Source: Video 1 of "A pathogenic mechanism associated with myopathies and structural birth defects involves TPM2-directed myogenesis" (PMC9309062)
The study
TPM2 encodes a skeletal muscle tropomyosin, an actin-binding protein. The authors express normal TPM2 or disease-associated TPM2 variants in Drosophila embryos, mouse C2C12 cells and zebrafish, and examine muscle development and function.

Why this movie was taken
To follow single embryonic muscle cells live as they form. Confocal time-lapse of living Drosophila embryos (stages 12-15). GFP-tagged human TPM2 is driven in a subset of muscle precursors by slou.Gal4; grey signal is GFP. Left: wild-type TPM2. Right: TPM2.K49Del, a one-residue deletion found in patients with cap myopathy. In each panel one longitudinal oblique 1 (LO1) myotube is pseudocolored, blue on the left and red/orange on the right; the color is added by hand and is not a second marker. Time zero is when GFP was first detected. Scans every 2 min; the clock (h:min), printed in the right panel, runs from 0:00 to 3:26. The length of the scale bar is not stated for the movie (5 µm in the matching figure stills).

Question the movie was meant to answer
How do the shape and leading edges of the LO1 myotube change over time with each form of TPM2?

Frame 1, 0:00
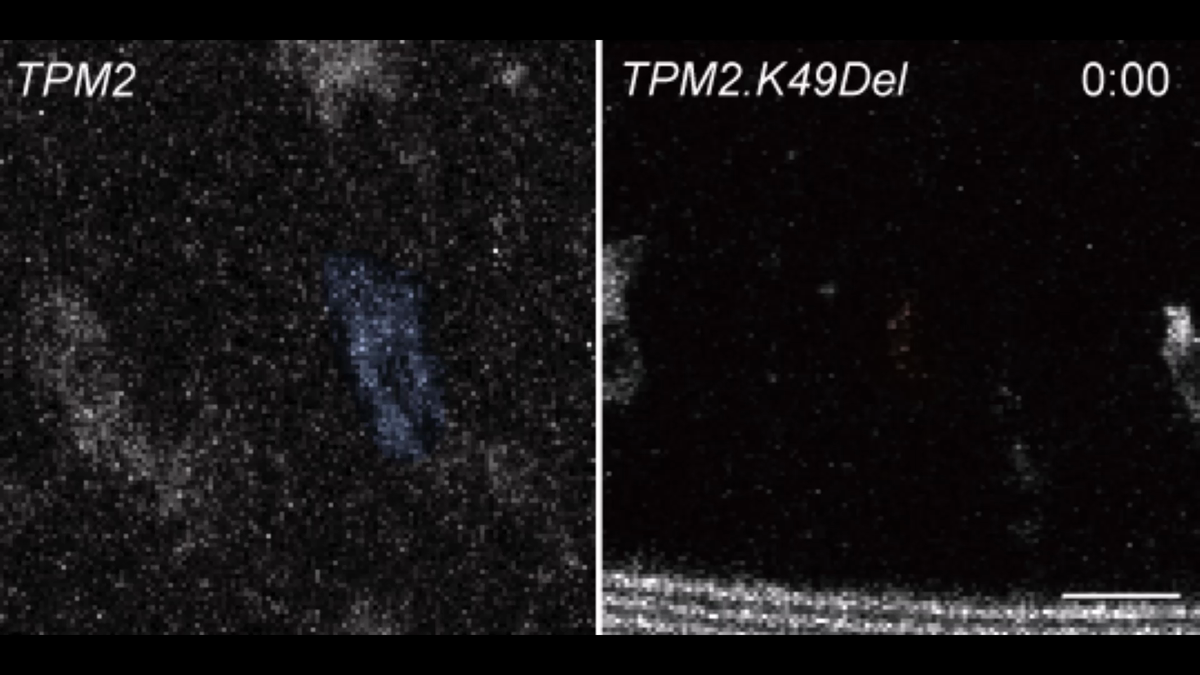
LO1 is one of about thirty body-wall muscles in each Drosophila abdominal hemisegment. Each begins as a founder cell. In earlier live imaging, the LO1 founder elongated and reached its attachment sites with a single nucleus, and fusion with myoblasts made it multinucleate only afterwards (PMC11417883). Its two ends act as leading edges, sending out actin-rich protrusions that navigate to tendon cells in the epidermis and attach there. Tropomyosin polymerises head to tail along actin filaments, stabilising them and controlling which myosins and other actin-binding proteins gain access. It is best known for regulating contraction, but fly myotubes lacking it fail to accumulate actin at the leading edge (PMC11417883), so here it is tested before sarcomeres exist. Losing K49 probably disturbs its coiled coil; in human myoblasts, tagged K49del still enters stress fibres but also forms aggregates and thickened filaments (PMC3769345). The flies' own tropomyosin is presumably still present, so any defect would arise despite it.

slou.Gal4 has only just begun producing detectable protein. The wild-type TPM2 cell is a short, oblique spindle with diffuse GFP and no obvious long protrusions. The K49Del cell shows only a few faint specks, although other expressing cells nearby are already brighter. Its outline therefore cannot yet be judged: the small labelled area reflects low reporter level, not necessarily a smaller cell.

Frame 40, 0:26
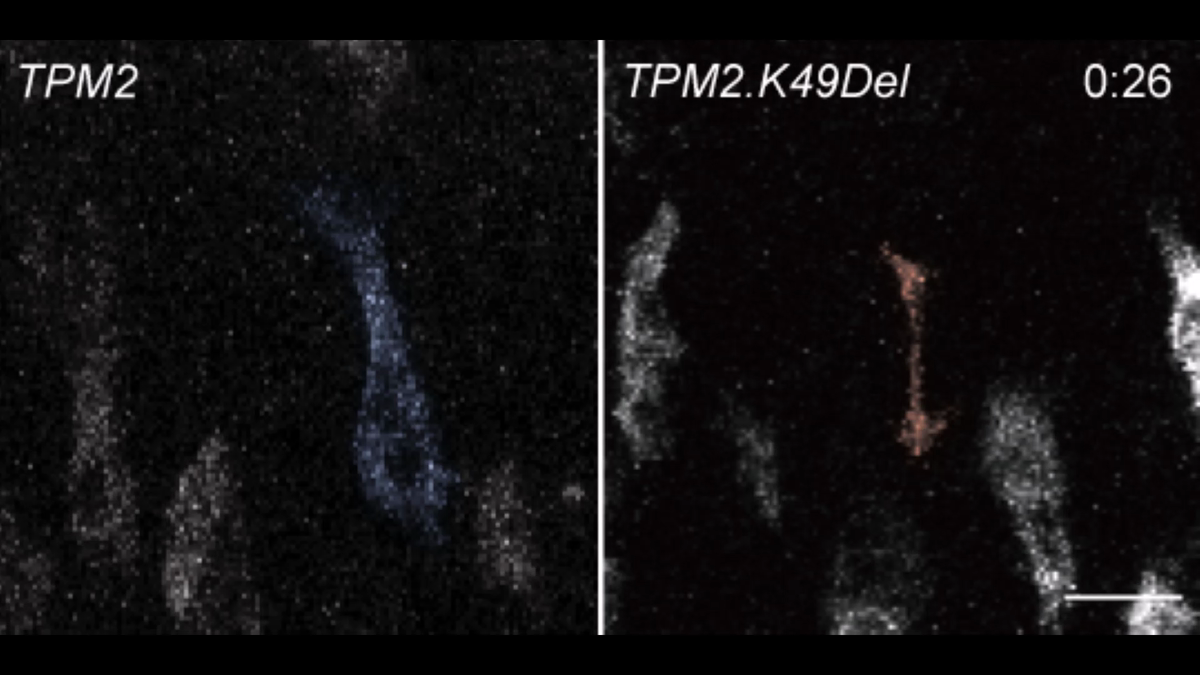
The wild-type TPM2 myotube has begun bipolar elongation. It lengthens fairly steadily to roughly 1.7 times its starting length, and from about 0:16 it narrows along one half, so the arm there ends in a small spread tip. The other half stays broad around a GFP-poor oval, probably a nucleus. Actin assembly at both ends probably drives the extension, while cytoplasm is drawn out of the narrowing half.

The K49Del myotube has now made enough reporter to show its form: a thin shaft with a small, irregular expansion at each end. The foot at one end appears by 0:16, and the other end widens by 0:26. Both ends can therefore form protrusions, but the cell lacks the broad body of its wild-type counterpart. Rising GFP accounts for some of its apparent growth. Its thinness might reflect altered actin organisation or a shallow optical section. Scarce myoblast fusion is a weaker explanation, because LO1 normally elongates before it fuses (PMC11417883). Neighbouring K49Del cells are broad, so the variant does not make every muscle cell thin.

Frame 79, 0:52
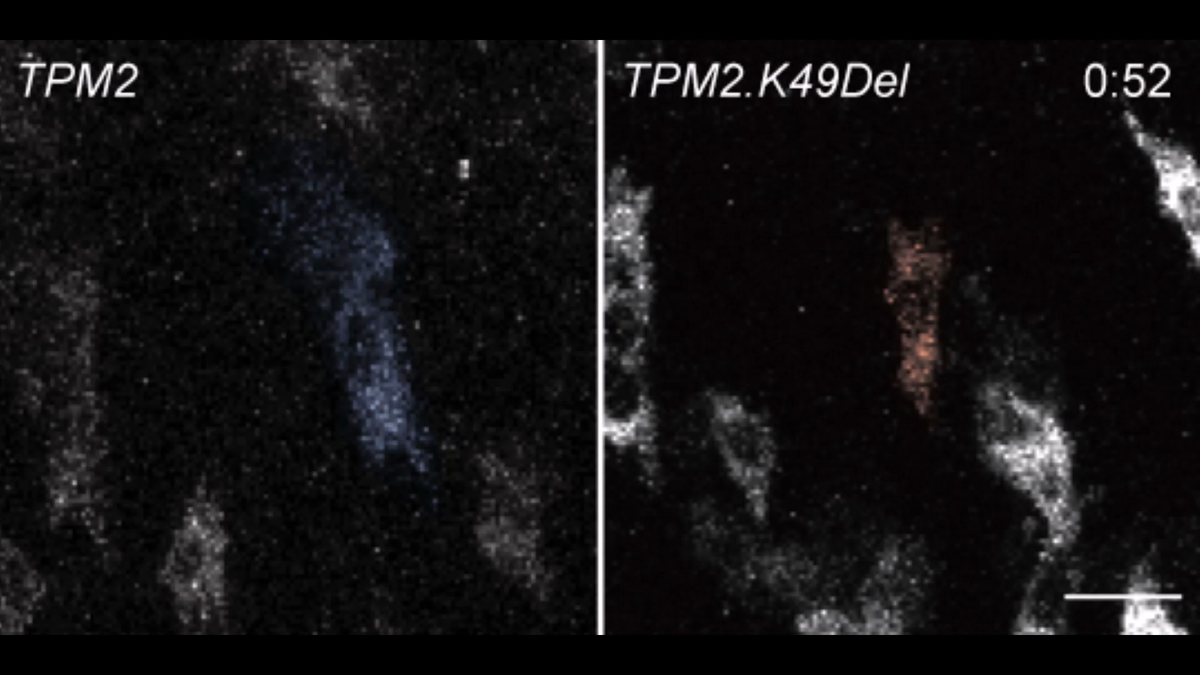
Both myotubes reshape over this interval without ending up longer. The wild-type TPM2 cell probes from its broad end: a slender protrusion appears at the tip by 0:28, stands out most at 0:36–0:40 and is gone by about 0:50, having retracted or left the focal plane. Part of its apparent growth comes from the body drawing back while the tip holds its place. Meanwhile the opposite, formerly narrow arm widens into a diffuse lobe, so cytoplasm has probably flowed into it. Such extension and withdrawal fits a leading edge exploring before committing to a tendon cell.

The K49Del myotube changes from a dumbbell to a stubby wedge, about half the wild-type length. One end widens into a cup from 0:34, with a GFP-poor centre that looks like an open fork at 0:38 and a closed oval by 0:42. This is probably cytoplasm surrounding a nucleus rather than two true protrusions. The shaft then fills by 0:48, while the opposite foot shrinks to a taper. Cytoplasmic flow or a focus shift could explain the thickening, so its earlier thinness was not a lasting feature of the variant.

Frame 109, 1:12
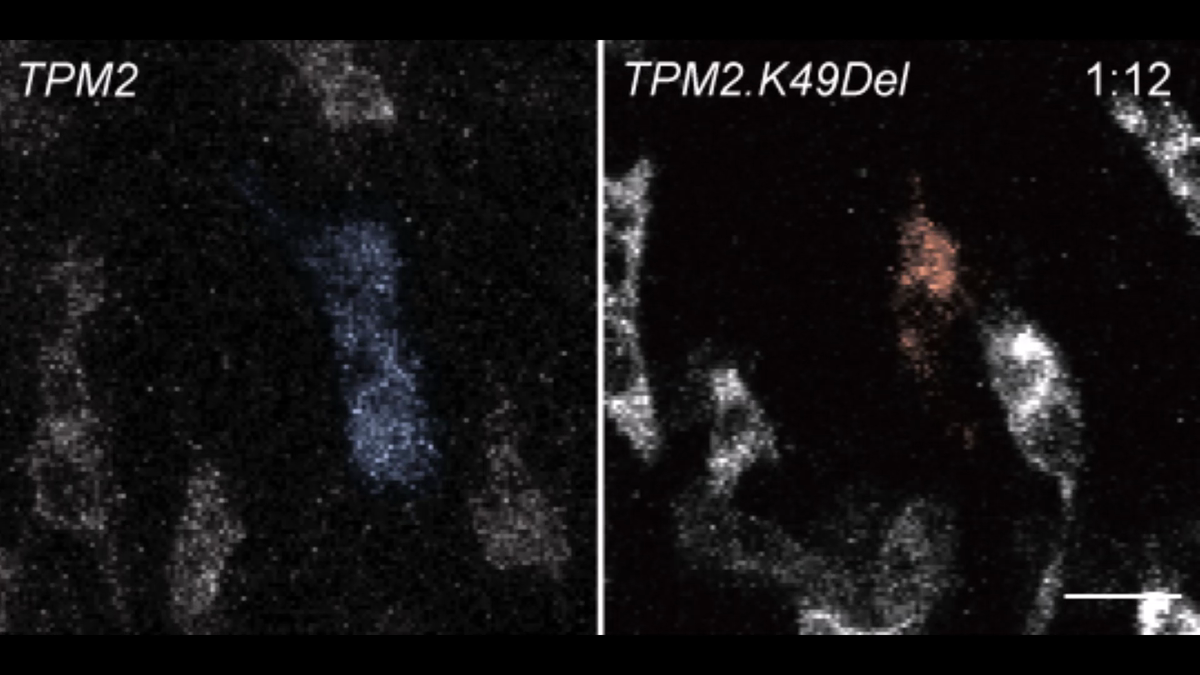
The wild-type TPM2 myotube gathers its cytoplasm into a thick column while keeping one fine leading process. Its diffuse lobe condenses, and from about 1:02 a faint, slender extension slants from the shoulder of that end and is still there at 1:12. The opposite end becomes broad and blunt. The cell body therefore stays robust while one edge probably continues exploring.

The K49Del myotube starts to elongate and then draws back. From 0:56 one end sharpens to a spike while the other pulls into a thin tail around a dark oval, strengthening the nuclear interpretation, and by about 1:00 the cell is roughly a third longer than at 0:52. A side branch points toward the neighbouring muscle cell from 1:00. It thickens by 1:08 and merges into a rounded mass by 1:12, while the shaft fades and the readily visible length falls back to its 0:52 value, leaving a detached-looking tail tip. Misdirected protrusion followed by withdrawal is plausible, but the branch follows the neighbour's own faint process, so hand-colouring may have misassigned it. The gap probably reflects a thin or out-of-focus shaft, rather than severing.

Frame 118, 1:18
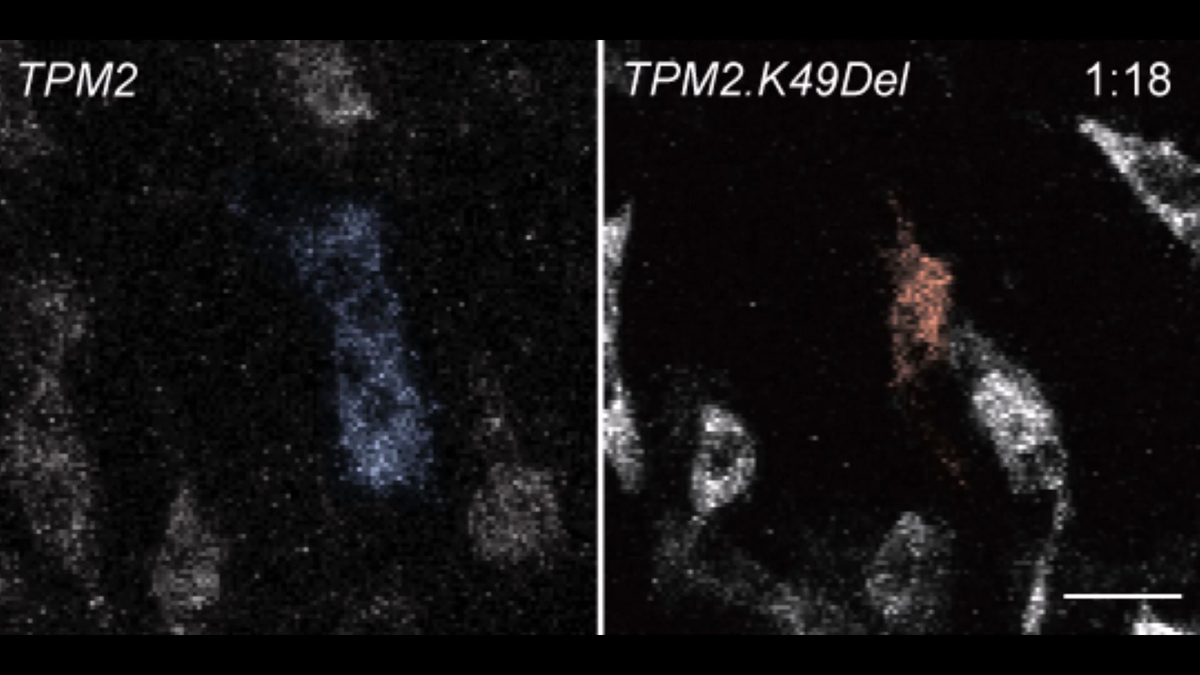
The wild-type TPM2 myotube holds its thick, elongated body with little net change in length. GFP becomes more even along the column, and the slanting leading process dims at 1:16 but is still faintly traceable at 1:18. That edge has probably not withdrawn for good; the process is near the detection limit.

The K49Del myotube redistributes its cytoplasm without lengthening appreciably. Its rounded mass spreads along the cell into a compact block by 1:16, and by 1:18 a fine process stands out again at one end. A faint GFP trail now leads toward the formerly isolated tail tip, supporting a thin, continuous shaft rather than a severed one. So both ends can still make protrusions, but the body remains short. The neighbouring muscle cell meanwhile extends a lobe up to LO1's flank, strengthening the suspicion that the earlier side branch was partly the neighbour's. They may be touching or merely overlapping in projection; nothing shows fusion.

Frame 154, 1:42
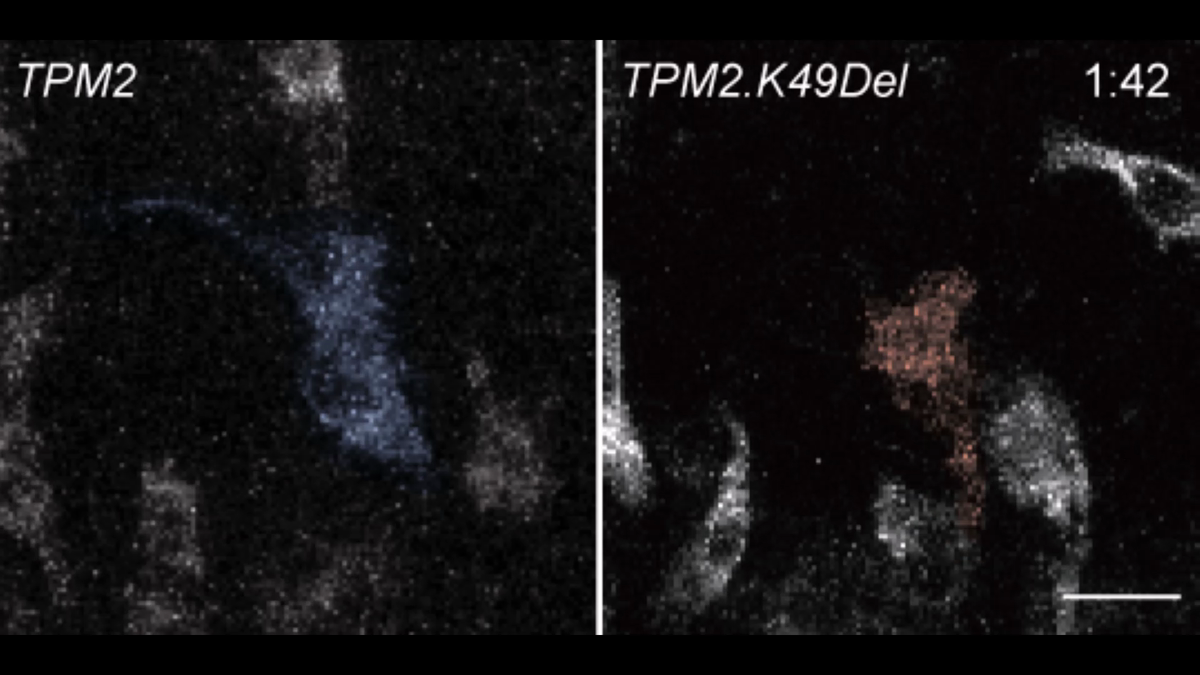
The wild-type TPM2 myotube now commits much of its visible outgrowth to one leading edge. The process that had dimmed at 1:18 is a short spur at 1:26, a faint arc by 1:30 and a brighter curved thread nearly as long as the cell body by 1:42, confirming that it had not withdrawn. Its sudden appearance by 1:30 may combine growth with entry into the focal plane. The new course probably corresponds to the turn known from earlier imaging, in which LO1's dorsal edge reaches a choice point after about an hour and heads for an anterior attachment site (PMC11417883). The body becomes somewhat shorter and broader, and its opposite end sharpens to a corner.

The K49Del myotube instead loses one fine process by 1:26 and rounds up by 1:30. A blunt lobe then emerges there in a new direction by 1:38, while the opposite tail fills with GFP and visibly joins the body from 1:34, strongly supporting a continuous shaft. This suggests unstable edge polarity, perhaps from poorly stabilised actin, although focus shifts could contribute. The neighbour's lobe dims at 1:26–1:28, but faint GFP bridges the two cells again by 1:30, so their contact or overlap is intermittent rather than ended.

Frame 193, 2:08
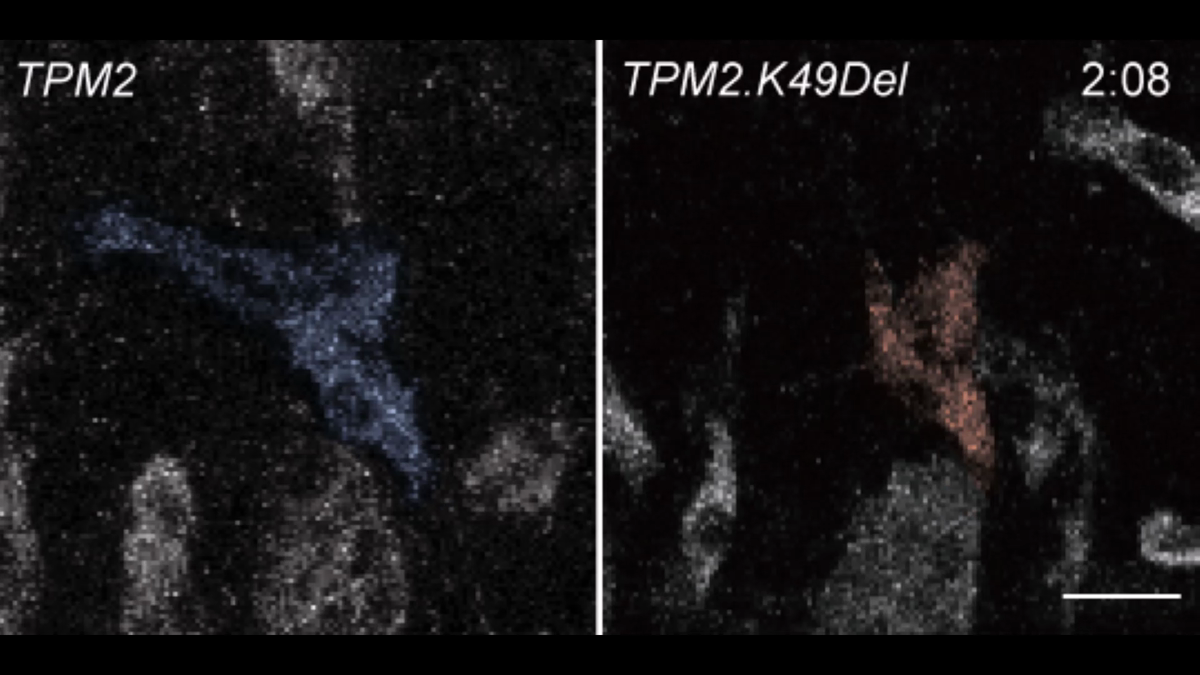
The wild-type TPM2 myotube consolidates its exploratory process into a stable arm. The process's reach changes little, but the thin thread thickens from its base, ends in a spread tip by 1:58, and is a broad extension of the body by 2:08. The column meanwhile narrows and its opposite end tapers, so cytoplasm has probably flowed into the arm behind an actin-supported leading edge, although fusion could also add volume. The old shoulder persists as a blunt corner. Attachment to a tendon cell cannot be judged, because none is labelled.

The K49Del myotube redistributes cytoplasm without net elongation. GFP rings a dark, probably nuclear oval from 1:46 to 1:54 while the thin tail fills into a thick wedge. A fine process projects from its flank, away from both ends, by about 1:52 and is prominent at 2:02. The opposite end then splits into two prongs, visible at 2:04 and 2:08. Their separate tips look more like true protrusions than the fork at 0:38, so several edges are active at once and none has become dominant. A new labelled cell appearing below and the neighbour's fading leave a focus shift possible.

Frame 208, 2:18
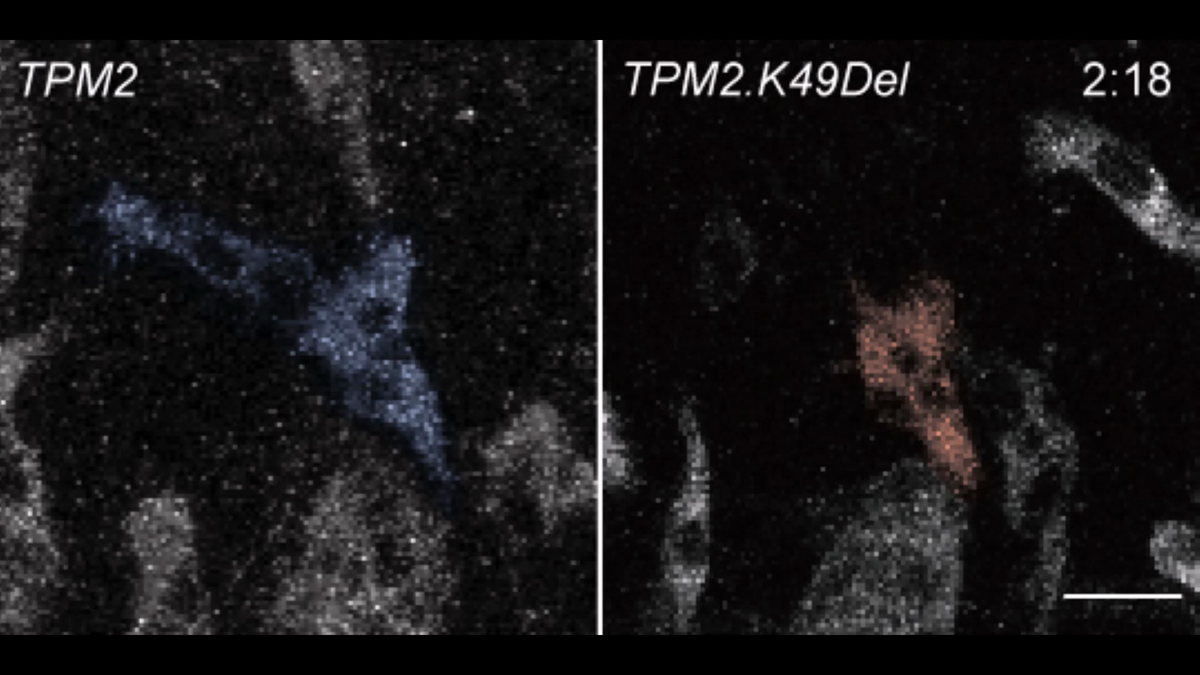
The wild-type TPM2 myotube maintains its two-ended, elongated shape. Its established arm keeps its reach and spread tip, while the opposite end draws out into a finer point from 2:14, making the cell slightly longer overall. GFP thins along the middle of the arm because two GFP-poor ovals lie there, and at 2:14–2:18 others appear in the shoulder and the body. Up to four possible nuclei are therefore spread along the cell; some could be vacuoles or noise. The old shoulder narrows into a short stub, so a third corner persists without becoming a competing arm.

The K49Del myotube keeps its forked edge without extending it. The cleft stays deep to 2:12, then becomes shallow at 2:14–2:18 as cytoplasm fills its base; fine threads still project from the prongs. The other end stays a blunt taper, and the flank process reappears at 2:14. This fits protrusions that form but do not yet develop into an arm, though tilt or focus could contribute. Two GFP-poor spots lie inside the body at 2:14–2:18; they are smaller than the earlier nuclear-looking oval, so they are possible nuclei but no proof of fusion.

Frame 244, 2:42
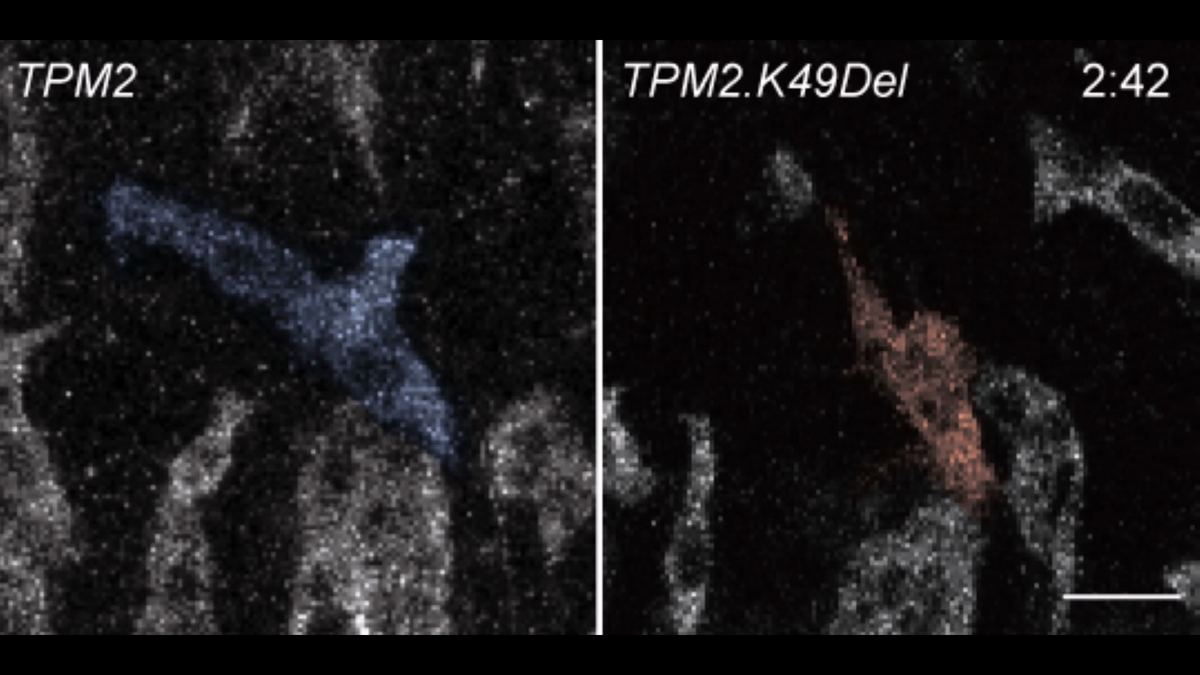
The wild-type TPM2 myotube consolidates its shape without extending further. Its long arm keeps its reach while GFP fills the thin middle stretch, so arm and body become one continuous, thicker beam. The opposite end broadens from a point to a blunter tip, and the old shoulder persists as a short stub. Cytoplasm probably evens out between leading edges that now hold their positions.

The K49Del myotube finally extends one edge. The cleft deepens again by 2:20–2:22, and the two prongs then diverge: one rounds into a blunt lobe, while the other, preceded by a faint thread at 2:30, becomes a long, thin process by 2:38 and thickens by 2:42, making the cell roughly a third longer. A fork at this edge can therefore resolve into one extension, although its persistence is untested. The process ends near a small labelled cell that also changes shape; fusion is not shown. The fine flank process, seen on and off since about 1:52, is prominent again from 2:24 to 2:40 and has largely faded by 2:42, so exploration continues away from the main axis.

